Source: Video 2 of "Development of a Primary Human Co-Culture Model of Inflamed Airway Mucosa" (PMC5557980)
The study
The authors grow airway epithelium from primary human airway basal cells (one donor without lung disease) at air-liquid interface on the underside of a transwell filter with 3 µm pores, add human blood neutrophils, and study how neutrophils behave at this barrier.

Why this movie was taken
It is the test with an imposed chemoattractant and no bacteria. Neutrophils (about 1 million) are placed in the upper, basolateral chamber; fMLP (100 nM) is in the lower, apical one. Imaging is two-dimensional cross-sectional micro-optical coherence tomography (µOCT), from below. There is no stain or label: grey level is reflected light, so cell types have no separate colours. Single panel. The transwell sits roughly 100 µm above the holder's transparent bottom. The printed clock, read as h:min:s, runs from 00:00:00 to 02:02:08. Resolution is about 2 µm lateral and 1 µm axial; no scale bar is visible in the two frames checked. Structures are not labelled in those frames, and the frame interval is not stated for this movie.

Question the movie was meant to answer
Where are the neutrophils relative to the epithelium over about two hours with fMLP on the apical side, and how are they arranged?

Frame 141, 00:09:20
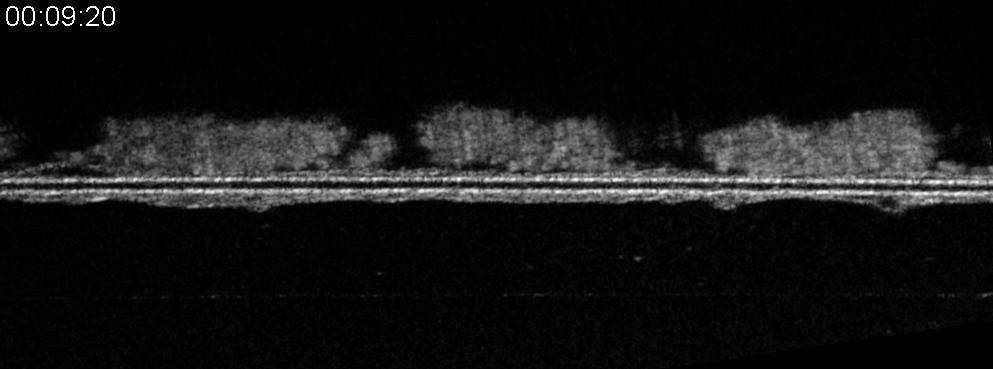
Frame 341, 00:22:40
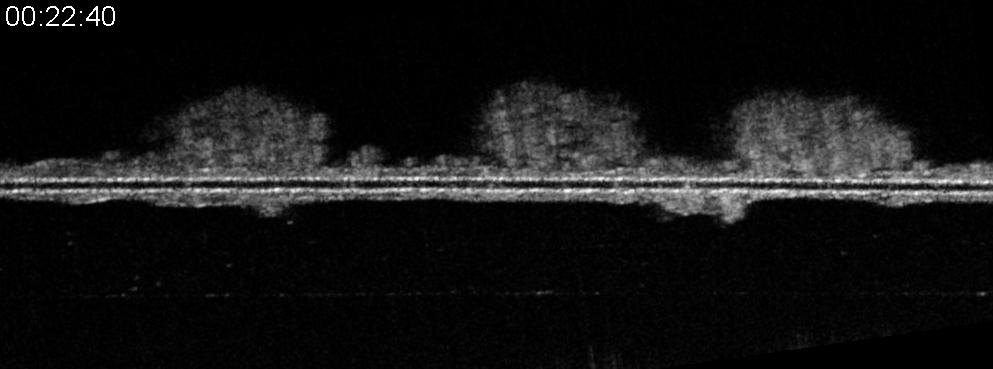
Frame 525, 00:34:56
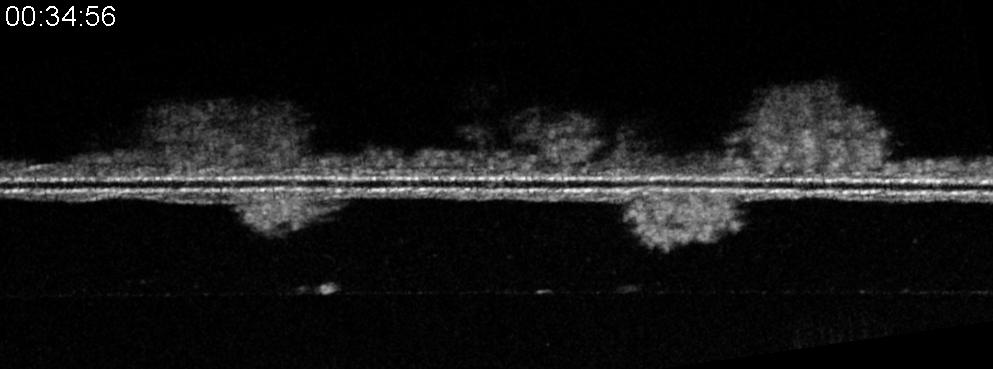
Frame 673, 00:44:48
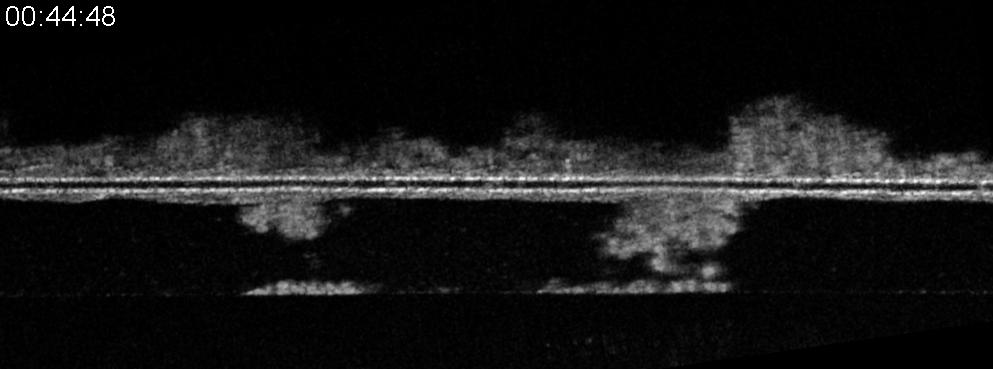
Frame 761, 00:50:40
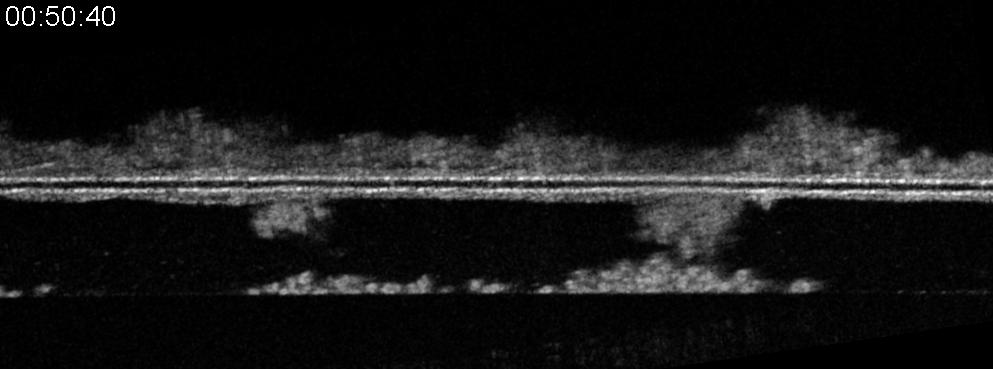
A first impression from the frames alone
Basolateral neutrophils dewet into three spaced domes, then spread back into a level layer. Frames: a continuous bed breaks into three masses at fairly regular spacing by about 9 min. These round into tall, steep-sided domes by about 20 min, then slump from about 29 min and form a broad uneven layer by about 66 min. Known: neutrophils can swarm by LTB4 relay, and cohesive cell layers can dewet when cell-cell adhesion exceeds adhesion to the substrate. Inference: the balance between cohesion and adhesion reverses partway through, while apical masses are already growing, so one change in activation or integrin state might drive both dispersal and transmigration. The regular spacing could be chance with only three domes in one plane.

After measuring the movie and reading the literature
Neutrophils heap into mounds, then flatten again
In two side-view movies, a flat bed of human neutrophils on the blood side of an airway barrier pulled itself into steep mounds by about 20 minutes, and then, mound by mound, sank to a thinner, flatter layer, partly by spreading sideways and more by losing cells from view.

What cannot be tested comes first. There is no unstimulated movie, no integrin or LTB4 block and no volumetric mass balance, so cause is open. What follows is geometry in a few movies.

In the main movie neutrophils settle within three minutes into an even bed on the basolateral face of the filter. The bed tears, neighbouring pieces fuse, and three masses stand by 9 min. Unevenness (CV of height) rises from 0.12 to 0.73 at 20.5 min. Cross-section is about constant from 7 to 28 min, as for a retracting cohesive layer, though it fell 9% between 3 and 20 min and brightness fell 12% between 7 and 28 min.

The mounds then sink separately, reaching half-loss at 31, 38 and 48 min; one sheds a piece toward an apical mass. Gaps refill from 9 to 28-30 px, but only 48% of the lost mound area reappears in plane. "Spreads back into a level layer" is therefore half right: the end layer is thinner.

Repeats are mixed. Of four other movies, two show the full cycle: Video 4 (PAO1; peak 20.3, half-fall 40.0 min; four of four mounds, staggered) and Video 6 (PAO1 with 12-lipoxygenase block). In Video 4 only 27% of the loss reappears in plane and the unevenness rebounds twice. Video 5 (vehicle) heaps but stays uneven to the end. Video 3, the only other fMLP movie, has no tall mounds. The cycle is thus seen without imposed fMLP, and not always with it.

The first reader's single switch for dispersal and crossing is not supported, but not excluded. Apical mass rises before loss in three of three mounds here, whereas in Video 4 two of four mounds start to sink as apical masses appear. Mounds flatten with CDC although the paper counts far fewer crossed cells (Fig. 4C); crossing there is reduced, not absent.

The best reading is transient clumping of activated cells, then local spreading plus loss across the barrier or out of plane. Its trigger may be chemical or simply the move from calcium- and magnesium-free to complete buffer at loading.

The paper describes basolateral clumping with both stimuli, and its Fig. 2D pictures mounds followed by flattening in this experiment. I found no text or plot on the reversal or its timing. Clustering then dispersal is known for wound neutrophils (PMC6856356). What remains new is modest: timings, staggered mound loss and partial refilling. A mock-treated movie with volumes every minute would be the next test.

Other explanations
(a) One switch drives both dispersal and crossing: ~0.15. Against: in the main movie the apical mass at site 2 rises at 20-22 min, before 25% loss in 3 of 3 mounds (27.5, 34.4, 38.4 min); mounds are staggered; Video 6 mounds flatten (95th percentile 87 to 52-59 px) although the authors count far fewer crossed cells with CDC (Fig. 4C); Video 3 crosses without tall mounds. For: in Video 4 apical onset is 22-26 min and 2 of 4 mounds reach 25% loss at 24.5 min, so the order does not separate there; crossing in Video 6 is reduced, not absent: my crude dark-gap measure falls 26%, against 37% in Video 5 and 46% in Video 3. 
(b) Draining through exit sites or across the filter: a real contributor, possibly the larger part of the loss (net area falls as apical area rises). As sole cause ~0.2: it does not explain gap refilling. 
(c) Movement out of the plane: can account for part of the loss, not excluded; sole cause ~0.1 because gaps refill and Video 6 (3D) flattens too. 
(d) Handling: Ca/Mg-free HBSS, then 1:10 into HBSS+ just before loading, may trigger the clumping; ~0.35 as trigger, compatible with the best explanation, untested. 
(e) Settling or flow: ~0.05; settling ends by about 3 min, before contraction; mounds change texture between frames, though that correlation also contains speckle. 
(f) Drift, shadowing, threshold: not supported.

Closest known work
NEAREST: PMC5557980 (source, opened): reports basolateral clumping with both stimuli and pictures the flattening in Fig. 2D. Left as new: numbers for the cycle, staggered loss of individual mounds, partial in-plane refilling. 
PMC6856356 (opened, passages): clustering followed by dispersal of zebrafish wound neutrophils, Cxcr1 desensitised, Cxcr2 promoting dispersal; same sequence, different setting. 
PMC5377939 (opened, passages): same µOCT assay on T84 with fMLP; crossing in discrete groups that stay adherent; anti-CD18 makes apical clusters more durable, a caution against assuming that beta2 block dissolves clumps; no basolateral rise and fall in the passages read. 
PMC10777075 (opened, passages): late growth control of neutrophil clusters on a chip; no layer breakup. 
PMC7406857 (opened, passages): RSV model, adherent clusters and basolateral sediment at 4 h; no mound time course. 
PMC5557605 (opened, passages): HXA3 then LTB4 amplification; no basolateral imaging found. 
Abstracts only: PMC4965216 (CD13 homotypic aggregation), PMC12442610 and PMC11908352 (active wetting, no neutrophils).

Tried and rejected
Regular spacing: untestable. Simultaneous switch: not supported, mounds are staggered in 2 of 2 2D movies. 'Apical growth precedes mound loss': holds for 3 of 3 mounds in the main movie, but only clearly for 2 of 4 in Video 4, so not kept as a general claim. 'Area conserved': narrowed to 7-28 min of the main movie; it fails in Video 4. 'Uncoupled from crossing': lowered, since it rests on one CDC movie, one vehicle movie and one fMLP 3D movie. The 3D movies are rendered projections with exact repeated frames (frame 1 = 2 in all three; Video 3 also 4 = 5, Video 5 3 = 4, Video 6 5 = 6; zero difference), so their times and heights are coarse. My dark-gap crossing measure also counts haze and apical clusters. Searches for neutrophil-layer dewetting returned no match in titles and abstracts; absence there is weak evidence.

